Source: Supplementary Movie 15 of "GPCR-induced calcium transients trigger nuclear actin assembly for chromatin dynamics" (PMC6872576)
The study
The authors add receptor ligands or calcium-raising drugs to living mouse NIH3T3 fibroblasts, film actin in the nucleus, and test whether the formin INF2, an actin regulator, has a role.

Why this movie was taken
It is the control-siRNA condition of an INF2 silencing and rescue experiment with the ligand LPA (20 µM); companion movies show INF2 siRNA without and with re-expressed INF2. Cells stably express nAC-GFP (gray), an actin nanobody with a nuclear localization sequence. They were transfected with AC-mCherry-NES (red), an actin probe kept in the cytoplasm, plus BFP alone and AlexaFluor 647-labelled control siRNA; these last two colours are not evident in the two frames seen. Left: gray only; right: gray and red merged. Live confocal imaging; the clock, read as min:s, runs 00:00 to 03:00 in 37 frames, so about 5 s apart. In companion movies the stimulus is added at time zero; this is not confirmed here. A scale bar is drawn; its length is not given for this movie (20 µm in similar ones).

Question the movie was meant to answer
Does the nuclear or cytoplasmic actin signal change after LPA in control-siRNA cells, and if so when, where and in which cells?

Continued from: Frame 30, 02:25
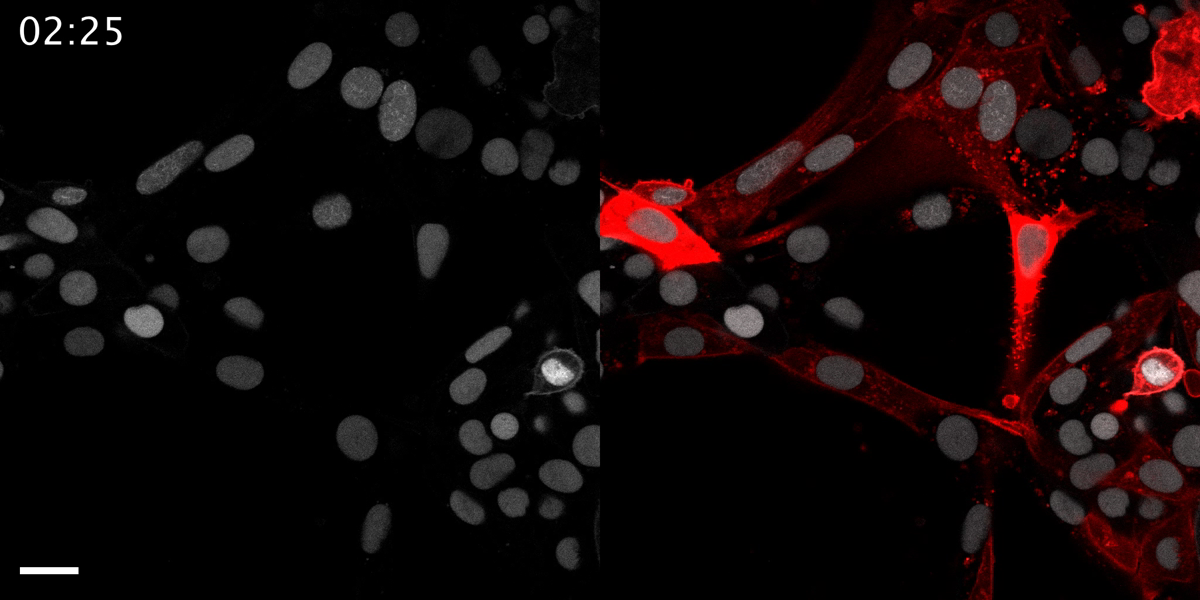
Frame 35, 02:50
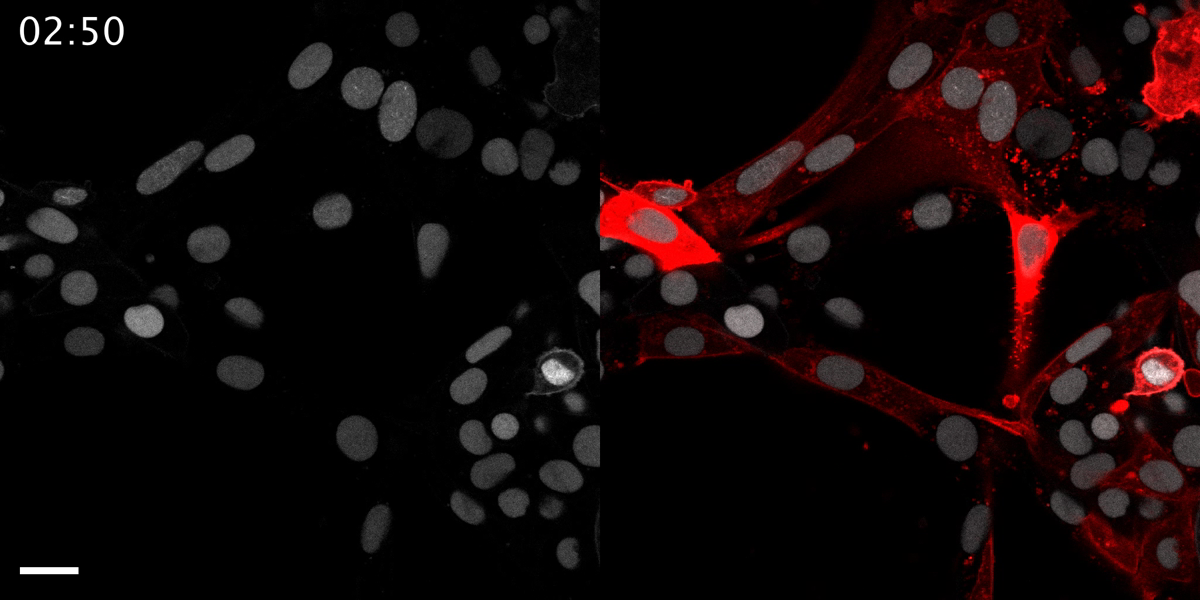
The elongated nucleus continues its slow actin disassembly, while other responding nuclei hold on to what they have. nAC-GFP's mesh is softer in the elongated nucleus at 02:50 than at 02:25; the isolated nucleus loses little more of its faint mottling. The round and oval nuclei of the upper group still contain short strands and a few bright spots, more distinct from about 02:40 as the focal plane moves back, without a clear net gain. The weakly responding oval nucleus on the other side of the round one stays at its starting smoothness.

Order of onset therefore does not predict order of clearance. The elongated nucleus assembled first yet was slow to lose half of its texture; the isolated nucleus, also early, lost it sooner; and the upper oval nucleus, which started seconds later, cleared fully by about two minutes. Clearance probably depends on how much each cell assembled and how fast its filaments turn over, with remaining spots perhaps being bundled filaments.

No new nuclei respond. AC-mCherry-NES edges in the long cell and the cell beyond it stay sharp with dim interiors, so the cortex has settled while some nuclear actin remains.

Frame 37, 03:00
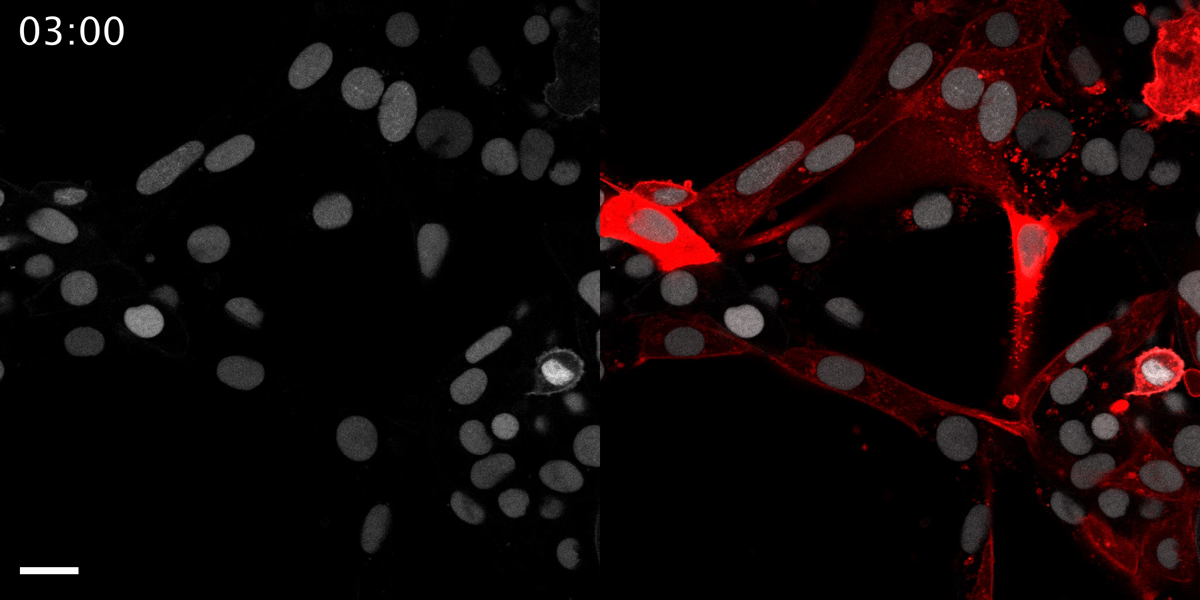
The responding cells end the recording with their nuclear actin response partly reversed, and little changes over these last 10 s. In the oval nucleus of the upper group, nAC-GFP strands and bright spots are at most slightly softer, while its round neighbour still holds a few spots; both keep over 40% of their texture gain. The elongated and small left-hand nuclei keep about a third, the isolated nucleus about a quarter, and the weakly responding upper oval nucleus none. Differences over these seconds are close to flicker.

AC-mCherry-NES still marks sharp edges in the long cell and the cell beyond it, the bleb on the cell with the small nucleus remains, now compact and bright, and the puncta around the large dim nucleus persist without a new perinuclear ring.

Overall, a subset of cells assembled nuclear actin within about 10–20 s and lost much of it over the following minutes, while cytoplasmic actin moved off the edges and was back by about 01:50, consistent with a brief nucleation pulse followed by turnover that is slower in the nucleus. Calcium-activated INF2 remains a plausible driver, but its requirement must be judged against the silencing and rescue movies.

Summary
These fibroblasts hold actin in cytoplasmic and nuclear pools, and LPA receptors can reorganise both, probably through calcium and formins. At 00:00–00:05 nAC-GFP fills the nuclei smoothly, suggesting little assembled nuclear actin. At 00:10 the elongated nucleus, the isolated one and a small one beside the brightest cell become grainy; by 00:20 the round and oval nuclei of the upper group and a few weaker responders follow. Texture is strongest at about 00:25–01:05, then declines at different rates: one weak responder is smooth by two minutes, others keep roughly a quarter to a half of their gain at 03:00. Many other nuclei stay smooth.

AC-mCherry-NES shifts at the same time. In the long cell below the gap, edges fall from about twice the interior signal to 1.2 times by 00:30–00:50, recover from about 00:55 and regain their start by about 01:50; the cell beyond it does the same slightly sooner. Actin probably moves briefly from cortex to cell interior and back, while strong nuclear responses clear more slowly. Blebs appear on two cells from about 01:00. Focal shifts at 00:05, about 00:40 and 02:00–02:30 alter thin parts of cells and are not responses. Calcium and INF2 activity are not imaged.

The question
Largely answered for this condition. Actin signal changes in both compartments. Comparing 00:00 with 00:20 shows nAC-GFP becoming grainy inside a subset of nuclei, mainly the upper group, the isolated nucleus and the small left-hand one, beginning at 00:10. The same frames show AC-mCherry-NES losing edge contrast and filling the interior, including beside some nuclei; no sharp perinuclear ring resolves. The 01:50 and 03:00 frames show cytoplasmic recovery and partial nuclear reversal. The timing fits LPA added at or near time zero, but there is no marked addition, long baseline or vehicle control. In the companion INF2-silenced movie no nucleus visibly gains such strands, which fits a role for INF2, but this movie alone cannot show that INF2 is required; several fields and the rescue are needed.

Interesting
1. The long cell below the gap strongly redistributes cytoplasmic actin by 00:20 while its dim nucleus barely changes; the cell beyond it shows only a weak, transient nuclear grain. The nuclear response may need a stronger signal, or dim probe may miss sparse filaments. I am moderately sure. Imaging nuclear and cytoplasmic calcium with both actin probes, over an LPA dose series, would test this.

2. Cytoplasmic edges are back by about 01:50, when several nuclei still hold half or more of their peak filament texture, and early onset does not mean early clearance. Nuclear actin may turn over more slowly, or nAC-GFP may stabilise it. I am fairly sure of the order, though it compares different cells, and unsure of the cause. Comparing clearance across probe expression levels, and after perturbing cofilin or nuclear actin export, would separate these.

3. Blebs appear on the cell with the small responding nucleus and on the spindle-shaped cell just as edges recover elsewhere. Rho-driven contraction against a briefly weakened cortex could explain this; with two cells, confidence is low. Imaging Rho activity and calcium together, and blocking ROCK or myosin II, would test it.

